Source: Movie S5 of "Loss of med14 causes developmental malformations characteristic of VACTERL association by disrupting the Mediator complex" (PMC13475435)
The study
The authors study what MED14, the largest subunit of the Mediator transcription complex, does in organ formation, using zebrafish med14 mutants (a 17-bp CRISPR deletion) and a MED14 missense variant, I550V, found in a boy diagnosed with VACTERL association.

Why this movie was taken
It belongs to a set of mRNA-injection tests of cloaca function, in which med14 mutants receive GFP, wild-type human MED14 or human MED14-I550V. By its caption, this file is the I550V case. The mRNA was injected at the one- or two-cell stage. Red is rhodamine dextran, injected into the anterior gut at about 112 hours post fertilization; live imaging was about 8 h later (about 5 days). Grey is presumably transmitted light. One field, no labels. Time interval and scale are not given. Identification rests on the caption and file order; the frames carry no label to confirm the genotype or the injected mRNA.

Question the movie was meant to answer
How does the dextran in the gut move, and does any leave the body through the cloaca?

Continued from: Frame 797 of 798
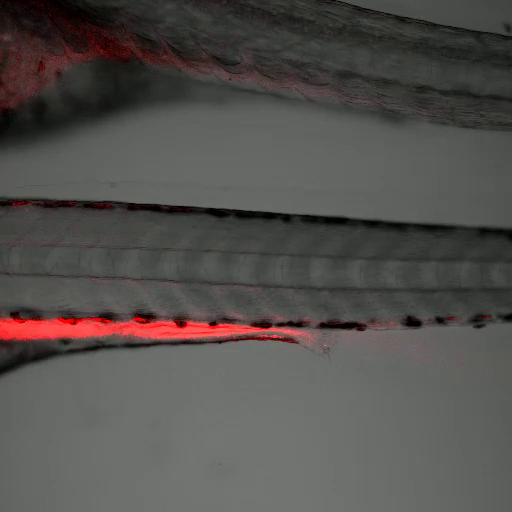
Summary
In zebrafish larvae of about 5 days, the gut is normally an epithelial tube wrapped in smooth muscle, with enteric neurons and pacemaker cells coordinating contractions that push contents out at the vent. Emptying needs both propulsion and an open outlet. Rhodamine dextran, largely unabsorbed, marks the fluid in the lumen.

From frame 1, about 8 h after anterior injection, dextran already fills the hindgut of this presumed I550V-injected mutant and tapers toward the end of the pigmented ventral wall, so the lumen is continuous nearly to its end. From frame 1 to 797 the column keeps its width, taper, lengthwise folds and standing narrowing. Followed at every second frame, no contraction forms or travels. A faint, stationary trace runs from the lip through the presumed terminal canal to a small tuft, probably the rim of the vent at the fin-fold margin, and a haze lies beneath the tail. Both only flicker as picture quality varies. Trunk muscle and notochord are also still, probably from anaesthesia or embedding. Without a frame interval, how long the gut stayed quiet is unknown.

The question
Dextran reached the terminal hindgut before recording began (frame 1), but it does not visibly move along the gut or leave through the cloacal opening during the movie (compare frames 41, 301, 491 and 797). The stationary trace near the tuft (frames 41, 301, 411) is probably dextran in the terminal canal, possibly with scattered light, and does not show passage.

The study's other movies show what working looks like. A wild-type larva fills its terminal canal and releases dextran about ten times, and a mutant given wild-type MED14 fills the canal about seven times with release at the rim. A mutant given GFP and an uninjected mutant show no such pulse, and neither does this larva. I550V therefore did not visibly restore excretion here. This rests on one larva per movie, on captions for identity, and on unknown frame intervals. Why the dextran stays is unanswered: with no contraction, a closed outlet and weak motility look alike. Anaesthesia is a weaker explanation than it seems, because gut contractions have been recorded in larvae under tricaine (PMC8821699, PMC11602112).

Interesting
1. The hindgut narrows smoothly toward the vent, keeps its folds and shows neither ballooning nor contraction. In zebrafish with an imperforate hindgut after slc20a1a knockdown, peristalsis continued and the distal gut swelled (PMC7426641). Loss of propulsion, alone or with a narrow outlet, may therefore contribute here, but a small injected volume or a stiff terminal gut would look similar. Confidence is low to moderate. Timed imaging with acetylcholine to stimulate contraction, plus sections through the vent, would test this.

2. A narrowing of about 30% partway along the column stays beside the same melanophores throughout. It is probably fixed wall shape, possibly sustained smooth-muscle tone. I am confident it persists, but unsure why. A smooth-muscle relaxant and staining for muscle and enteric neurons would separate these.

3. A faint haze persists beneath the tail as a wedge that widens away from the vent, where the ventral fin fold should lie, with none below the ventral wall farther forward. It could be signal held in or scattered by the fin fold, or slow seepage; its shape is unlike the blob of dextran at the rim in larvae that excrete. Confidence in its origin is low. Confocal sections, uninjected siblings, and washing followed by timed imaging would distinguish these.

